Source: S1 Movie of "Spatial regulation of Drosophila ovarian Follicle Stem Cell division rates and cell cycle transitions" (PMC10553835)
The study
The authors use live imaging and FUCCI cell cycle reporters to study the cycling of FSCs at different anterior-posterior positions in the germarium, with normal or altered signals.

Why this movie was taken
It is the control (wild-type) example. A freshly dissected germarium in Matrigel from an adult female kept 3 days at 29C; C587-GAL4 drives nuclear FUCCI reporters in escort cells and FSCs, mostly ending posteriorly at layer 1 (the most posterior) FSCs. Anterior is left. Green (GFP) only: G1. Green plus red (RFP), appearing yellow: G2 or M, with M told by morphology. No colour, or red only: S phase. The grey background appears to be transmitted light (not stated). Confocal z-sections containing the arrowed layer 1 FSC; single panel, 7 frames, one every 10 min, clock in hour:min (00:00 to 01:00). The scale bar is unlabelled; the legend of the related still figure gives 10 µm, which may not apply here.

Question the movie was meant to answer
Does the reporter colour or shape of the arrowed cell change over the hour, and if so, when and how?

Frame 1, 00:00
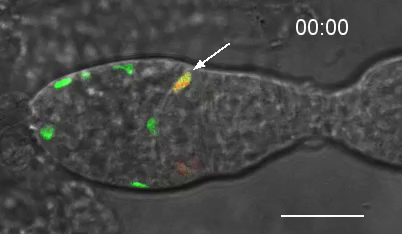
The germarium is the anterior workshop of the ovariole, where germline cysts move posteriorly past somatic escort cells and then gain a follicle cell coat. Between these territories lie the FSCs. In earlier work, layer 1 FSCs directly produce follicle cells and incorporate EdU more often (about 33%) than layer 2 (20%) or layer 3 (8%), whereas adult escort cells normally do not divide (PMC7695452). Fly-FUCCI reads the cycle through protein destruction: the GFP-tagged E2F1 fragment is degraded in S phase, and the RFP-tagged Cyclin B fragment is removed by APC/C from late mitosis through G1. The movie asks whether one layer 1 FSC moves through its cycle within an hour.

At the start, the arrowed FSC carries both reporters, placing it in G2 or M. Its nucleus is still elongated, lying obliquely against the germarium wall, which favours G2 over a rounded mitotic cell, though one frame cannot show how close division is. The anterior cells, several flattened along the wall as expected for escort cells, hold GFP alone and so read as G1, as does a deeper cell just anterior to the FSC. Near the opposite wall, at a similar anterior-posterior level, lie two faint patches. The more posterior has RFP without measurable GFP, suggesting S phase; the other also holds a trace of GFP, so it could be in late S or early G2, or simply out of focus. Neighbouring somatic cells are therefore not cycling in step.

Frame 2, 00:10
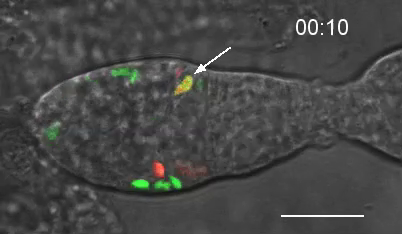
The arrowed FSC remains in G2 or very early M. Its nucleus keeps both reporters, so CRL4-Cdt2 is not destroying the E2F1 fragment (no S phase) and APC/C has not yet cleared the Cyclin B fragment. It is still elongated and oblique against the wall, with no rounding or splitting, so G2 remains the better reading. Its slightly more even mix of reporters is too small a change to call a transition.

The other cells mostly differ because the optical section has shifted. A small, faint G1 nucleus now lies just posterior to the FSC and a faint RFP-only one between the FSC and the wall, so the FSC has close neighbours in other phases that could be confused with it later. The deeper G1 cell is almost lost from the section, while G1 nuclei and one strongly RFP-positive nucleus with little GFP appear near the opposite wall. That nucleus is probably a cell already in S phase, since building so much RFP within ten minutes is unlikely. Faint, mostly RFP signal just posterior to it persists, consistent with continuing S phase. Cells in G1, S and G2 thus lie close together, supporting asynchronous cycling.

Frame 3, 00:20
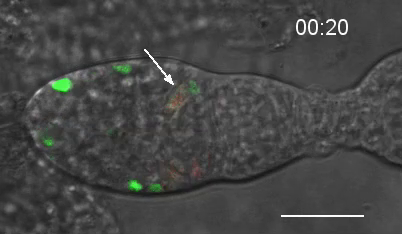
The arrowed FSC has probably left interphase and is entering mitosis. Both reporters are still detectable, but the compact bright nucleus has given way to a dim, blurred oblique patch, slightly longer than the nucleus was and lying farther from the wall. Nuclear envelope breakdown would do this, because the nuclear reporters would spread through the cytoplasm and be diluted without being destroyed. The persisting RFP argues against completed APC/C clearance, and the residual GFP against established S phase. Dilution alone does not explain everything: GFP falls more than RFP, to roughly a fifth of its earlier total in the section against about a third. No separated daughters are visible.

A focal shift is the main alternative, since the bright RFP-positive nucleus near the opposite wall has vanished and a bright G1 nucleus has appeared anteriorly. However, the small G1 neighbour just posterior to the FSC has grown somewhat brighter while the FSC dimmed, so defocus does not easily explain all the dimming. Other anterior cells remain G1. The faint RFP patches near the opposite wall are too weak, and one too mixed with GFP, to stage reliably.

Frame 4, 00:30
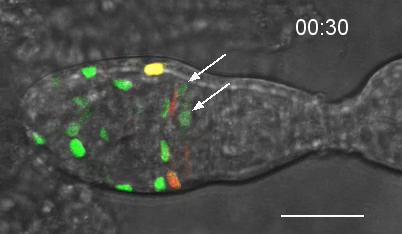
The layer 1 FSC has probably completed its division: its single two-reporter patch is replaced by two separate, faint nuclei carrying GFP alone, which the authors mark as the pair to follow. Weaker GFP also fills the space between them, perhaps reporter still in the cytoplasm after envelope breakdown. This strengthens the earlier reading of mitosis. At anaphase, APC/C would destroy the Cyclin B fragment and remove RFP, while the E2F1 fragment survives until S phase, so both daughters enter G1 with GFP. Separation and RFP loss both fall within this ten-minute gap, so their order is unseen. The daughters lie at similar anterior-posterior levels, so this division has not visibly sent one ahead of the other.

The optical section has clearly changed too, bringing many G1 nuclei and a bright G2 nucleus by the near wall into view, together with an RFP-rich nucleus with some GFP by the opposite wall, in late S or early G2. The daughters' identity therefore rests partly on the arrows, for two reasons. A small G1 cell already lay near the upper one, and a thin RFP-only nucleus just anterior now occupies almost the spot where the FSC's patch lay. That nucleus is probably a neighbour in S phase, but the frames alone do not prove it.

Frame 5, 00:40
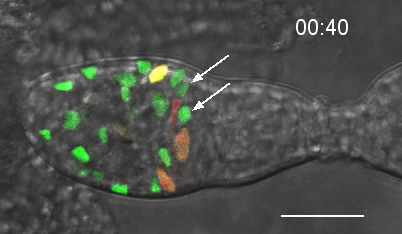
The two FSC daughters are now clearly in G1. Both marked nuclei hold GFP alone and are more compact and better defined than ten minutes ago; the lower one is almost three times brighter and the upper almost twice. The weak GFP between them has cleared. This supports the division reading: after mitotic exit, re-formed nuclei would re-import and concentrate the surviving E2F1 fragment, while APC/C keeps the Cyclin B fragment low. A shifted optical section may add to the brightening, since more G1 nuclei come into view, although several anterior G1 nuclei hardly change. The pair keeps nearly the same spacing and anterior-posterior level, so neither daughter has visibly moved off. A second G1 nucleus now beside the upper daughter leaves some doubt about its identity.

Toward the opposite wall, two large elongated nuclei carry RFP with weaker GFP, which suggests late S or early G2, as the E2F1 fragment returns once replication ends. The one by the wall already looked like this ten minutes ago; the other lies where only faint RFP showed, so it has probably come into focus rather than made both reporters anew. The thin RFP-only neighbour still reads as S phase, and the bright cell by the near wall as G2.

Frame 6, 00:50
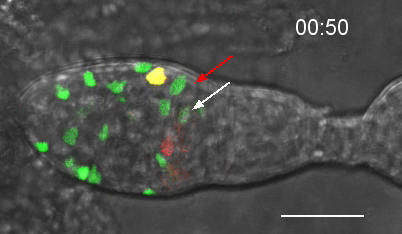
The FSC daughters may be starting to leave G1. The lower daughter has lost about two thirds of its GFP in ten minutes without gaining appreciable RFP, while nearby G1 nuclei and the G2 cell by the near wall stay bright. Destruction of the E2F1 fragment by CRL4-Cdt2 as replication begins would do this. The upper daughter is no longer distinct: one larger G1 nucleus remains where two lay, and it could be the neighbour or the daughter. The authors' arrow changes at this position and points just posterior to that nucleus, where there is no reporter. Its meaning is not given, but loss of both reporters is how early S phase would look.

A focal shift remains a real alternative. Toward the opposite wall, the two large nuclei with RFP and weaker GFP have become diffuse, faint patches beside a newly visible RFP-only S-phase nucleus, which favours defocus there over simultaneous nuclear envelope breakdown, and the lower daughter lies next to that region. A weak GFP-only nucleus has also appeared just posterior to the lower daughter, probably another cell entering the section. The G2 cell looks rounder and keeps both reporters, which could mean approaching mitosis or a different slice through its nucleus.

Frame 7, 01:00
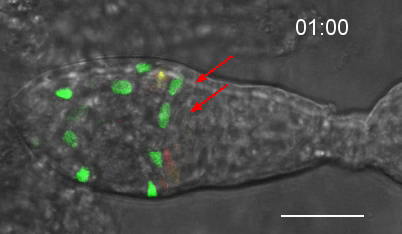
The FSC's two daughters have probably both left G1 and entered S phase. GFP is now at background at both marked positions, while two G1 nuclei just anterior keep theirs almost unchanged. As replication begins, CRL4-Cdt2 destroys the E2F1 fragment; with the Cyclin B fragment not yet rebuilt, early S-phase cells carry neither reporter. The lower daughter's loss completes the dimming seen ten minutes ago, and the upper one may have been slightly ahead. If so, GFP-only G1 lasted no more than about 40 minutes in the lower daughter and 30 in the upper. A short G1 would suit layer 1, where about a third of FSCs are in S phase in a one-hour EdU pulse (PMC7695452). The sections were chosen to contain the marked cell, which favours real loss, but defocus remains possible because several anterior G1 nuclei also vanished, and an empty position cannot show that a nucleus is still there.

The rounded G2 cell by the near wall is reduced to a small two-reporter spot within a faint, diffuse halo. Nuclear envelope breakdown could explain this, as proposed for the FSC, but so could a slice through the nucleus's edge.

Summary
Somatic escort cells and FSCs in the germarium are at different stages of the cycle. Fly-FUCCI reports this through protein destruction: CRL4-Cdt2 removes the GFP-E2F1 fragment in S phase, and APC/C removes the RFP-Cyclin B fragment from late mitosis through G1. Most anterior cells hold GFP alone throughout, reading as G1. Cells in S and G2 lie among the G1 cells at the FSC level.

The arrowed layer 1 FSC carries both reporters in an elongated nucleus at 00:00–00:10, so it is in G2. By 00:20 its signal is dim and diffuse, probably because the nuclear envelope has broken down, although GFP falls more than RFP. At 00:30 two separate GFP-only nuclei are marked, consistent with completed division and RFP destruction, and at 00:40 they are brighter, more compact G1 nuclei. By 00:50 the upper daughter is no longer distinct and the lower has lost about two thirds of its GFP; by 01:00 neither marked position has any, probably marking entry into S phase. Shifting optical sections limit the tracking of individual cells.

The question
The arrowed cell changes in both reporters and shape. It goes from GFP plus RFP in an elongated nucleus (00:00–00:10), to a faint, diffuse two-reporter patch (00:20), to two GFP-only nuclei (00:30–00:40), to no distinct nucleus at the upper position and weakened GFP at the lower (00:50), and then to no reporter at either (01:00). The best reading is G2, mitosis, G1, then S phase.

The movie answers the question partly. Division is well supported if the arrows are right, although anaphase is not seen: at 00:30 a thin RFP-only nucleus sits where the FSC's patch lay, and a G1 neighbour lies near the upper daughter. The same study's movie of a germarium with raised JAK-STAT activity shows a similar sequence, in which a compact two-reporter FSC nucleus becomes a diffuse oblique band and then two marked GFP-only nuclei. S entry is less secure, because cells without reporter cannot be told from cells out of focus.

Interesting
1. G1 may be very short: roughly 10–30 minutes for the upper daughter and 20–40 for the lower. The daughters might inherit enough Cyclin E activity to start replication quickly; in earlier work, excess Cyclin E greatly raised the fraction of FSCs in S phase (PMC7695452). Confidence is moderate to low. Test with full z-stacks every 2 minutes, a PCNA reporter and reduced Cyclin E.

2. The sisters may enter S phase up to about 20 minutes apart, or at nearly the same time, given the ten-minute sampling and the lower daughter's fading by 00:50. Any difference could come from unequal inheritance of regulators or local signals. Confidence is low, given the upper daughter's uncertain identity. Test by tracking many sister pairs with a constitutive nuclear marker.

3. The daughters lie at nearly the same anterior-posterior level, separated across the germarium. Such a division could keep both in layer 1, leaving any later difference in fate to movement; FSCs are known to exchange anterior-posterior positions and to move around the germarium (PMC7695452). Confidence is moderate for their early position and low for any rule about orientation. Test by imaging spindles in many FSCs, then following the daughters for hours.

